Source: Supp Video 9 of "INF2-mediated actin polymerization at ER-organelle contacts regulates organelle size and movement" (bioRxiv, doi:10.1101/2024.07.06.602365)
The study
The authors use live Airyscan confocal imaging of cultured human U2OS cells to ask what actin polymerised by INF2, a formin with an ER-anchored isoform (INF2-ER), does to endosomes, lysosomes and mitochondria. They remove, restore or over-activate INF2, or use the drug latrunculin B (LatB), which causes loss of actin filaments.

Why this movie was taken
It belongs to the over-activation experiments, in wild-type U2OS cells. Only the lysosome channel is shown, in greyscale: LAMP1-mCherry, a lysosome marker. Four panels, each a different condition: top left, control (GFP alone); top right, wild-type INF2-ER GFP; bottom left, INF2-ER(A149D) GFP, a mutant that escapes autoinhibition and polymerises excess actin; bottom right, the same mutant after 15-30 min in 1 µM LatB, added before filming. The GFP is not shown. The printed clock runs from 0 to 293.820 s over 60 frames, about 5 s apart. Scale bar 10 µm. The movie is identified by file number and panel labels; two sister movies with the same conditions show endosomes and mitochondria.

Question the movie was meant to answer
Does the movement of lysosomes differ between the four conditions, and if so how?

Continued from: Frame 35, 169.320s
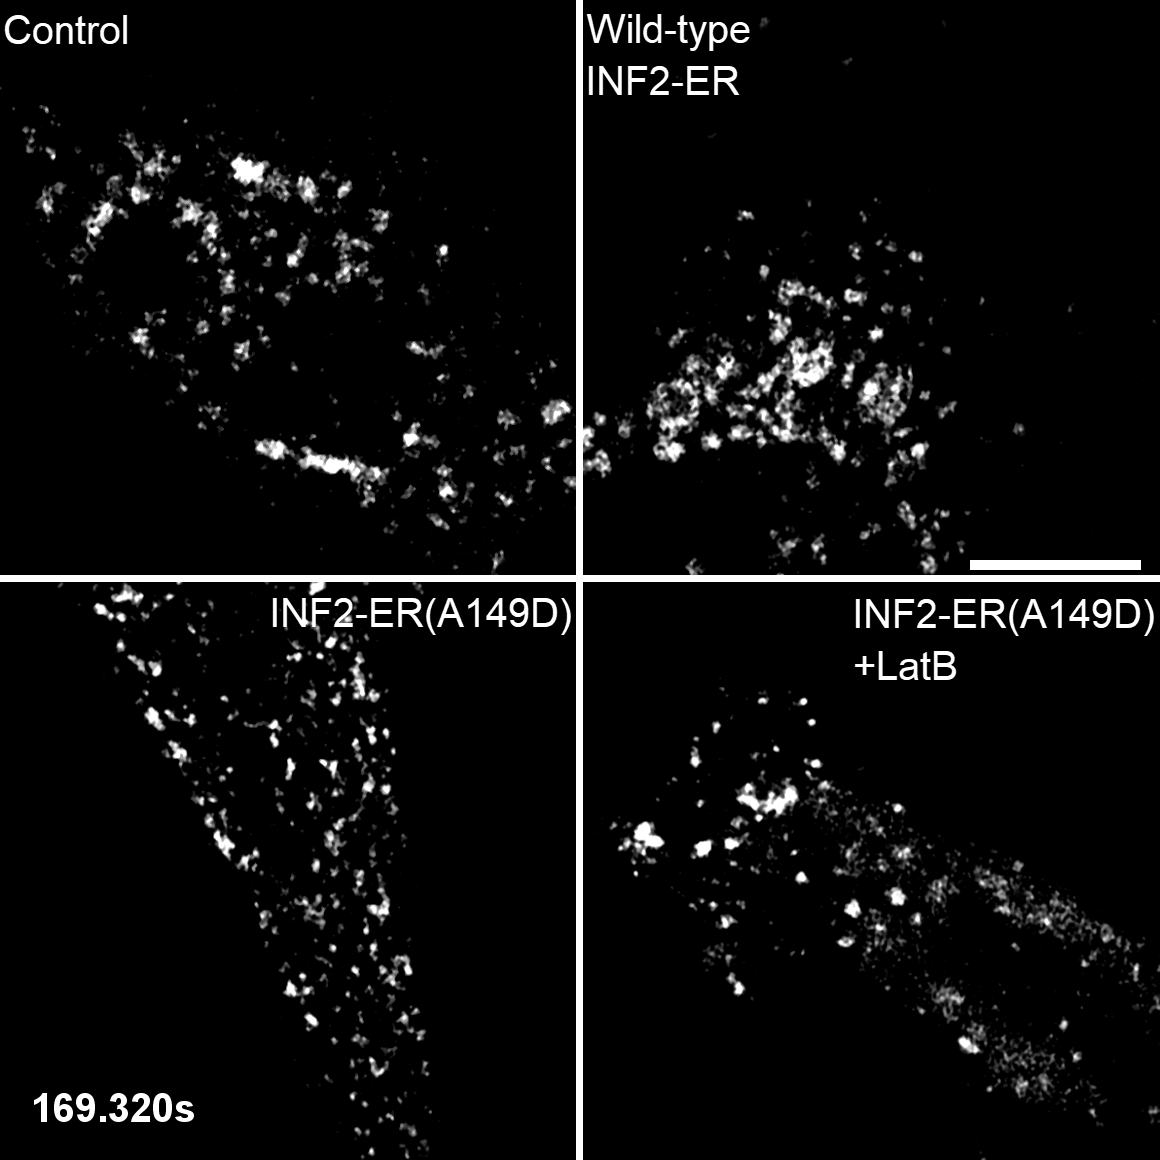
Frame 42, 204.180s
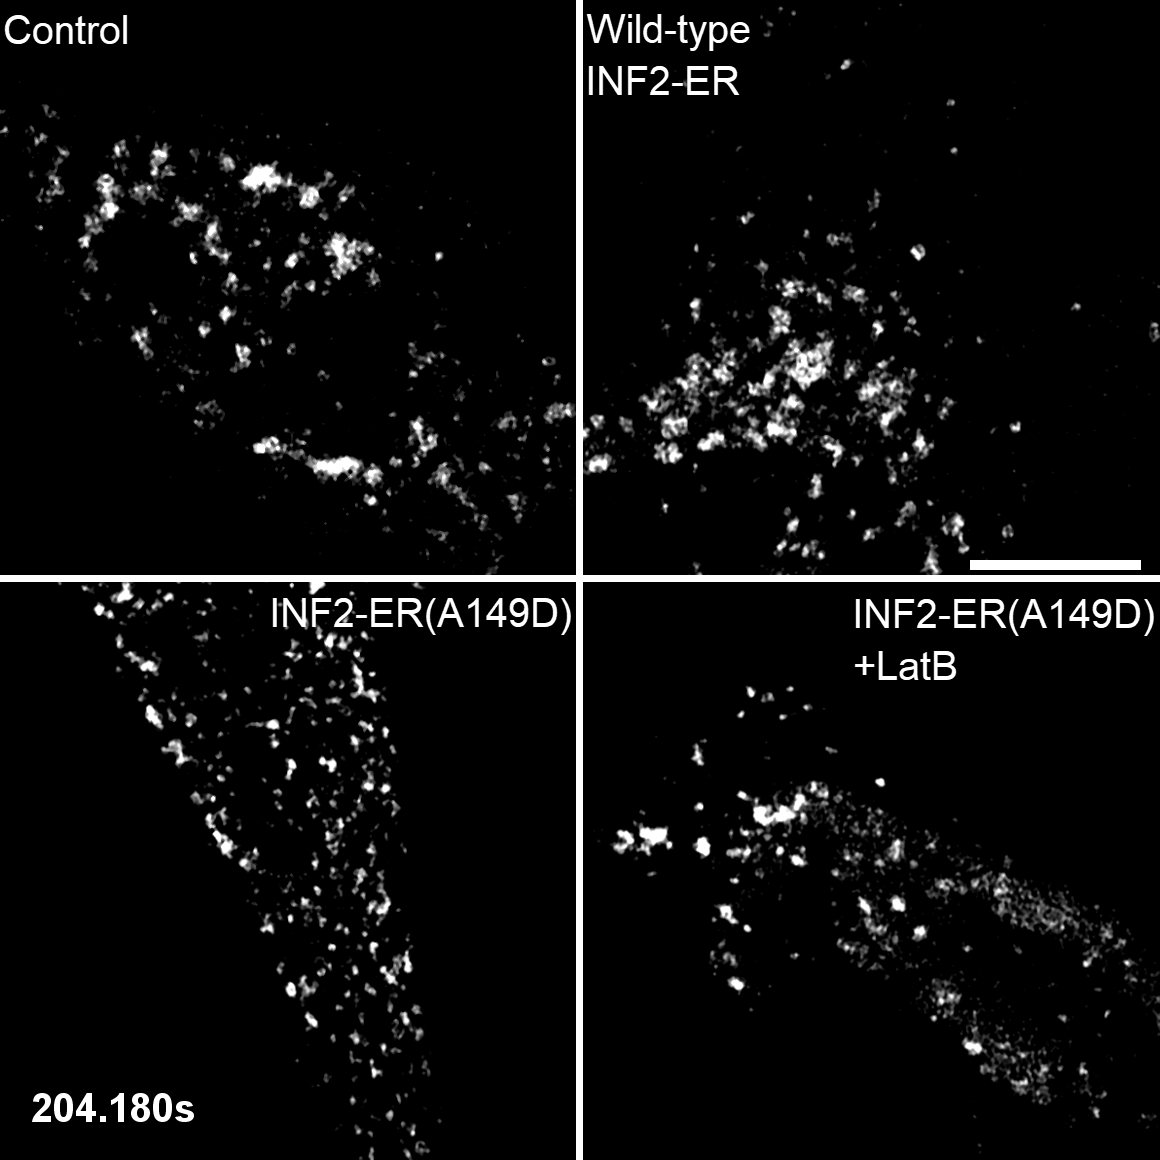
Lysosomes in the wild-type INF2-ER cell rearrange within their crowd: at its outer flank, the outline of a rounded LAMP1-poor space breaks up and the rings there split into smaller pieces, while the flank group itself, visible since the start, keeps its place. This favours a lasting cluster whose packing changes over one stable enlarged compartment, although movement out of the focal plane could contribute. Small lysosomes also appear farther out in the cytoplasm, probably by outward transport or by entering focus.

Control lysosomes likewise gather, with loosely spaced ones beside the nuclear region condensing into one cluster over the last 15 s or so, while the anchored row thins at one point and peripheral lysosomes reshuffle.

After LatB, the group at the cell tip stays compact for about 20 s, then parts into two, while the neighbouring arc draws into a denser bar. Small marginal lysosomes shift repeatedly, yet a few bright bodies stay put, consistent with intermittent pulling.

In the A149D cell, the edge chain and most bright interior lysosomes keep their order past 200 s, so the apparent confinement shows no sign of relaxing.

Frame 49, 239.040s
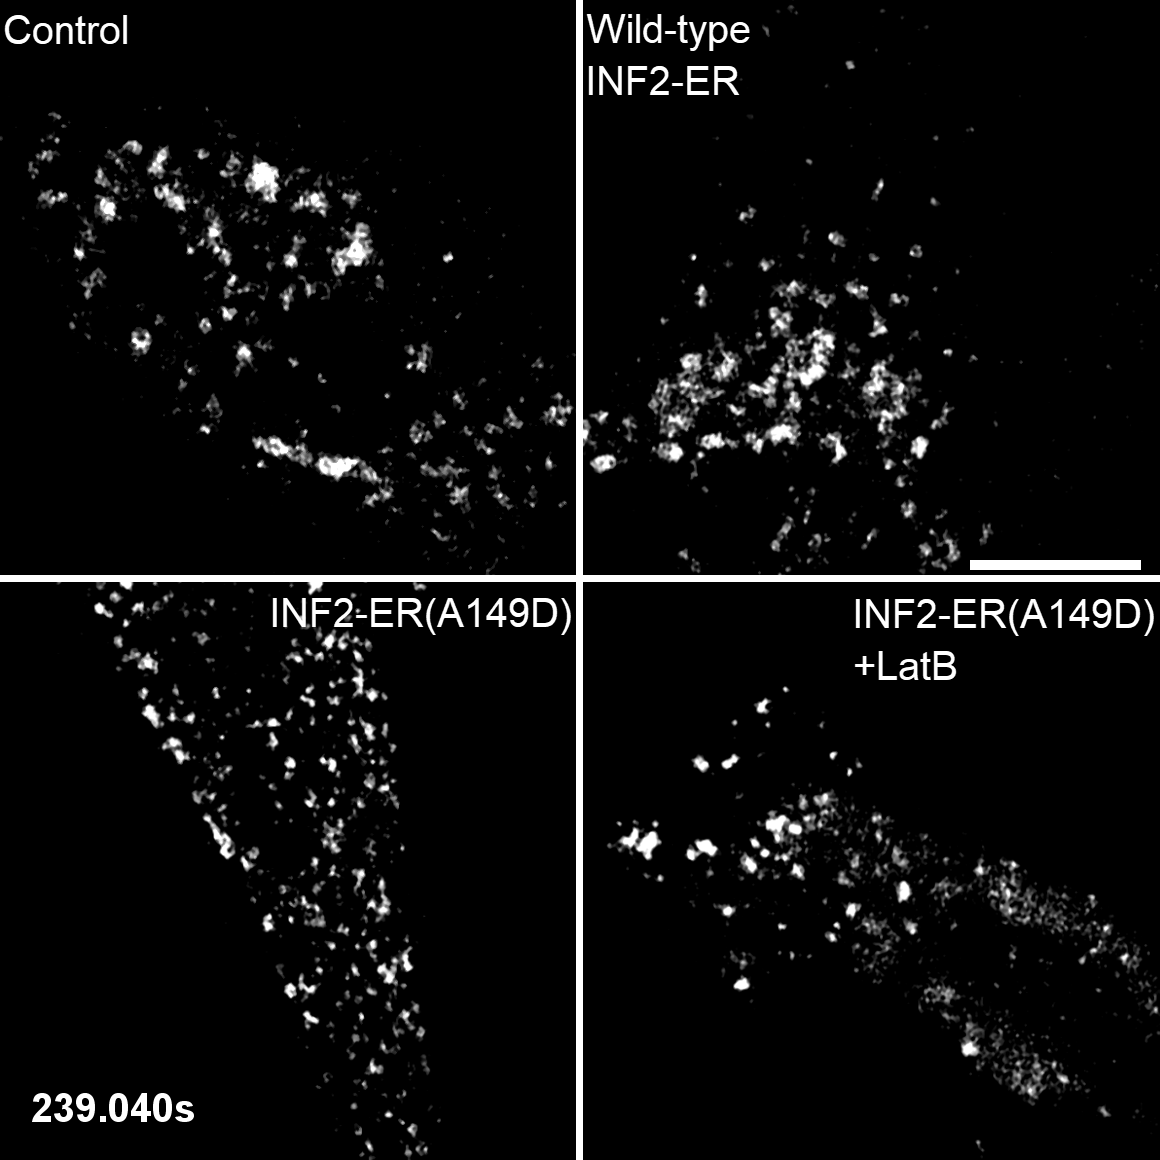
After LatB, lysosomes still travel individually. From about 214 s, LAMP1-positive bodies appear between the dense bar and a lysosome near the upper margin. One elongated body then shifts outward and ends beside that lysosome, less than 2 µm away. It probably left the bar under motor pulling, although five-second sampling leaves its exact origin uncertain. Meanwhile the bar opens into separate bodies, and the tip group gathers, splits and gathers again. Two bright lysosomes near the lower margin barely move, so the released motility remains selective.

In the A149D cell, the edge chain and most bright interior lysosomes keep their order to nearly 240 s, with only local shape changes.

Control lysosomes beside the nuclear region compact further, while a peripheral cluster disperses and its neighbours reshuffle; the anchored row persists. With wild-type INF2-ER, small LAMP1 rings form a mesh again at the crowd's flank, supporting repeated regrouping, while lysosomes across the dark, probably nuclear, region fade or rearrange, perhaps partly by leaving focus.

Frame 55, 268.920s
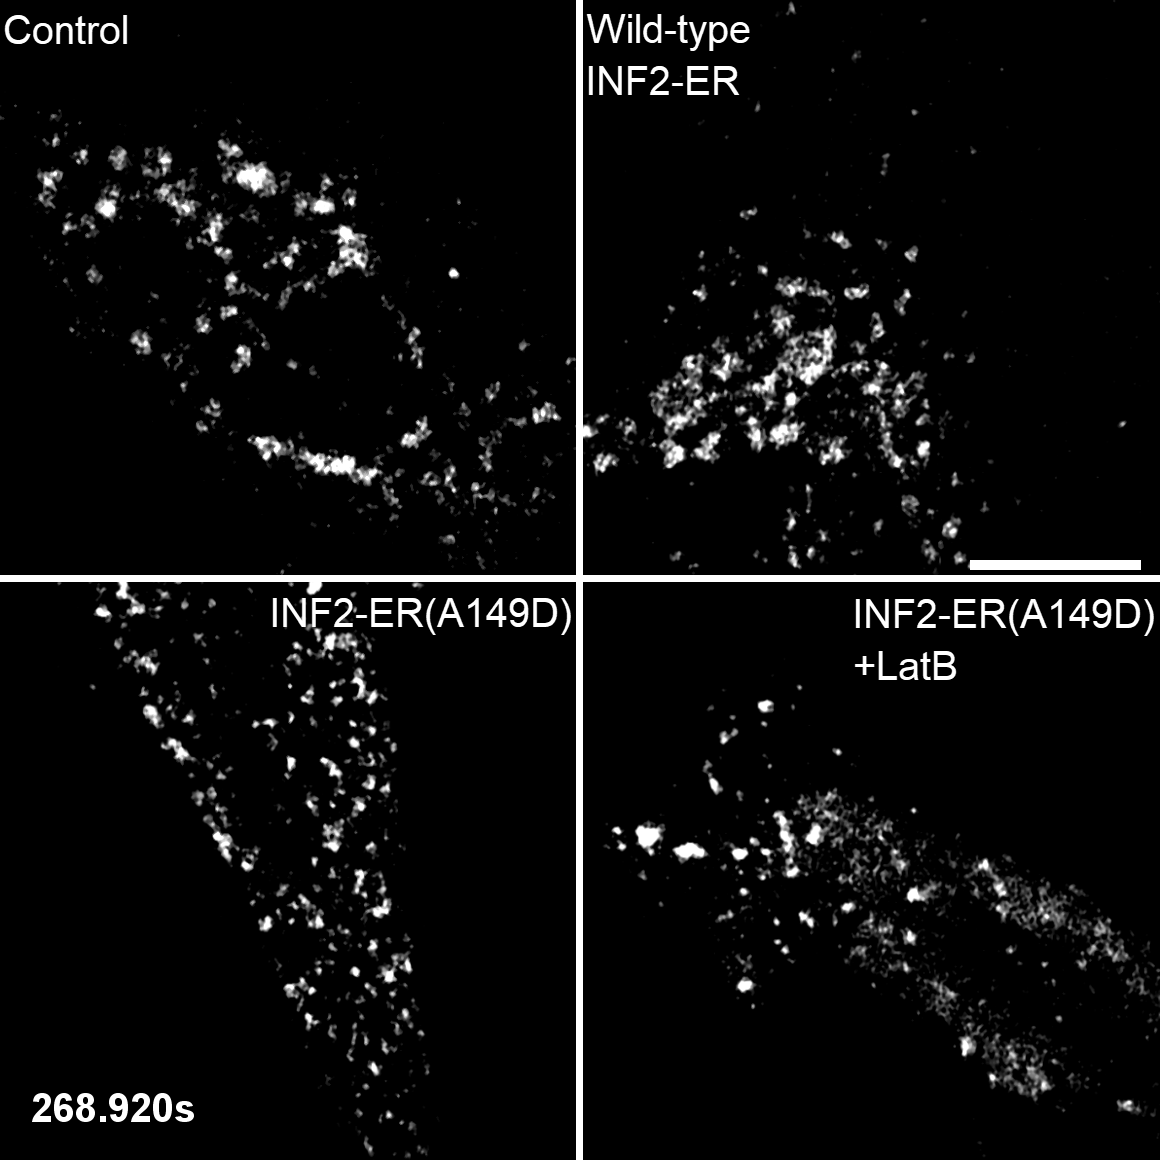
After LatB, the pair of lysosomes that had met near one side margin parts again within about 5 s. One moves outward toward the margin while the other heads inward, covering roughly 2 µm by about 254 s, then apparently backs up by about 1 µm and pauses. Opposite motion by neighbours, followed by a reversal, is hard to explain by drift and fits kinesin and dynein competing on microtubules. The tip group compacts again and the inner bodies line up in a short file. Near the opposite margin, one bright lysosome barely moves, but its neighbour dims and breaks up at about 260 s, perhaps as a small group parting or by leaving focus, so even long-stationary bodies are not all permanently held.

The A149D cell keeps its edge chain and most bright interior lysosomes in order almost to 270 s, with only small local changes, so confinement persists.

Control lysosomes reshuffle in the periphery around the anchored row. With wild-type INF2-ER, the crowd's flank fills in and then reopens into an arc around a LAMP1-poor space while the group keeps its place, again suggesting changing packing within a lasting cluster.

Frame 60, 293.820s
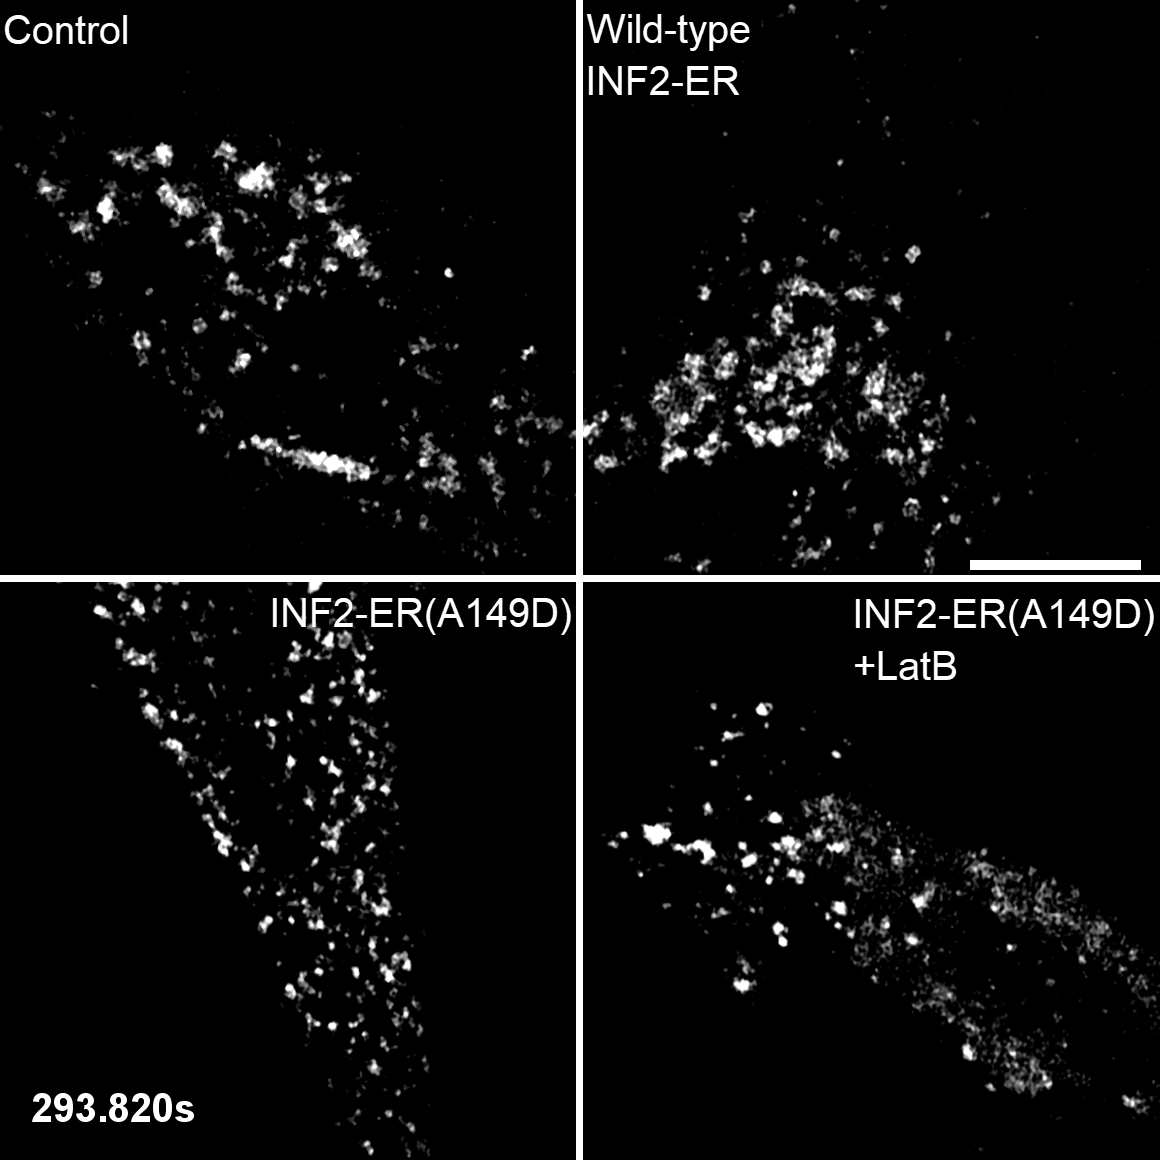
Lysosomes after LatB stay mobile to the end of the recording. The short inner file breaks up into separate bodies, and small lysosomes become more spread out between the tip group and one side margin, while the brightest body at each side margin barely moves. Such selective displacement still fits intermittent motor pulling.

In the A149D cell, the edge chain and most bright interior lysosomes keep their order over these last 25 s, with only local changes. Control lysosomes draw the anchored row into a straighter, denser band, while some peripheral ones regroup into loose clusters near its end. With wild-type INF2-ER, lysosomes refill the LAMP1-poor space at the crowd's flank without the cluster leaving its place.

Lysosomes thus rearrange in all conditions except A149D alone, where they are broadly held, though not frozen: about two thirds of its brighter lysosomes at the start still have one within 0.5 µm at the end, against under half with wild-type INF2-ER, about 30% in control and about 20% with LatB, which is no more than chance. The contrast with LatB suggests that this restraint needs actin filaments, probably as a cage or tether, but LatB removes filaments of every origin. With one cell shown per condition and no actin or microtubule label, the mechanism remains open.

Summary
Lysosomes normally travel in stop-start runs, driven by kinesin and dynein on microtubules, while actin can propel, tether or obstruct them. In the control, the row beside the probable nucleus stays anchored, thinning and closing up again into a denser band by 294 s, while peripheral lysosomes reshuffle throughout. With wild-type INF2-ER, a juxtanuclear crowd holds its place from first to last while LAMP1-poor spaces inside it open and close, and its outlying lysosomes change position. In the A149D cell, the edge chain and most bright interior lysosomes keep their places, with local jitter and slow turnover. In the A149D cell given LatB, lysosomes gather into a compact cluster by 65 s, loosen by 90 s, repack, regroup over 2 µm nearer the cell tip by 169 s and keep dispersing and regrouping to the end. Excess actin filaments therefore probably cage or tether lysosomes against their motors.

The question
Yes, movement differs. Between successive time points, bright lysosomes shift by a median of about 0.08 µm with A149D, against 0.17 with wild-type INF2-ER, 0.18 with A149D plus LatB and 0.21 in control. After 30 s, about 90% of A149D lysosomes still have one within 0.5 µm, against about 60% in control and LatB and 70% with wild-type INF2-ER. After 294 s the values are about 66% for A149D, 47% for wild-type INF2-ER, 29% for control and 22% for LatB, where chance alone gives 16-28%. Wild-type INF2-ER lies between A149D and control partly because its crowd persists. The movie answers clearly for these four cells but only partly for the conditions in general. It shows one cell each, and the LatB cell was not filmed before the drug, so recovery is inferred by comparing cells. LatB removes all actin filaments, not only those made by INF2. Five-second sampling misses fast runs, nearest-position matching cannot follow identities in crowds, and without actin or microtubule labels the mechanism stays open.

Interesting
1. Lysosomes in the A149D cell are small, separate and dispersed: large LAMP1 patches are about half the area of those in control and wild-type INF2-ER cells. The LatB cell's bodies are nearly as small but gather into clusters. Excess actin might prevent contact or fusion, or promote fission. Confidence is low, because cell shape, expression and display vary. Measuring lysosome size and spacing in many cells, before and after acute INF2 activation, would test this.

2. After LatB, bright, mobile bodies at one cell end coexist with fine, diffuse LAMP1 signal flanking the probable nucleus. The fine signal could be small LAMP1 carriers, ER-retained protein or out-of-focus lysosomes. The pattern is clear but its meaning is uncertain. Z-stacks with ER and Golgi markers and an acidity or cathepsin probe would separate these, and LatB on control cells, filmed the same way, would show whether it needs A149D.

3. The control's row stays anchored and straightens while its neighbours move, so some restraint exists without excess actin. It might follow perinuclear microtubules or ER contacts. Its persistence is well supported, its cause a guess. Co-imaging microtubules and ER, then nocodazole or loss of ER-lysosome tethers, would test it.

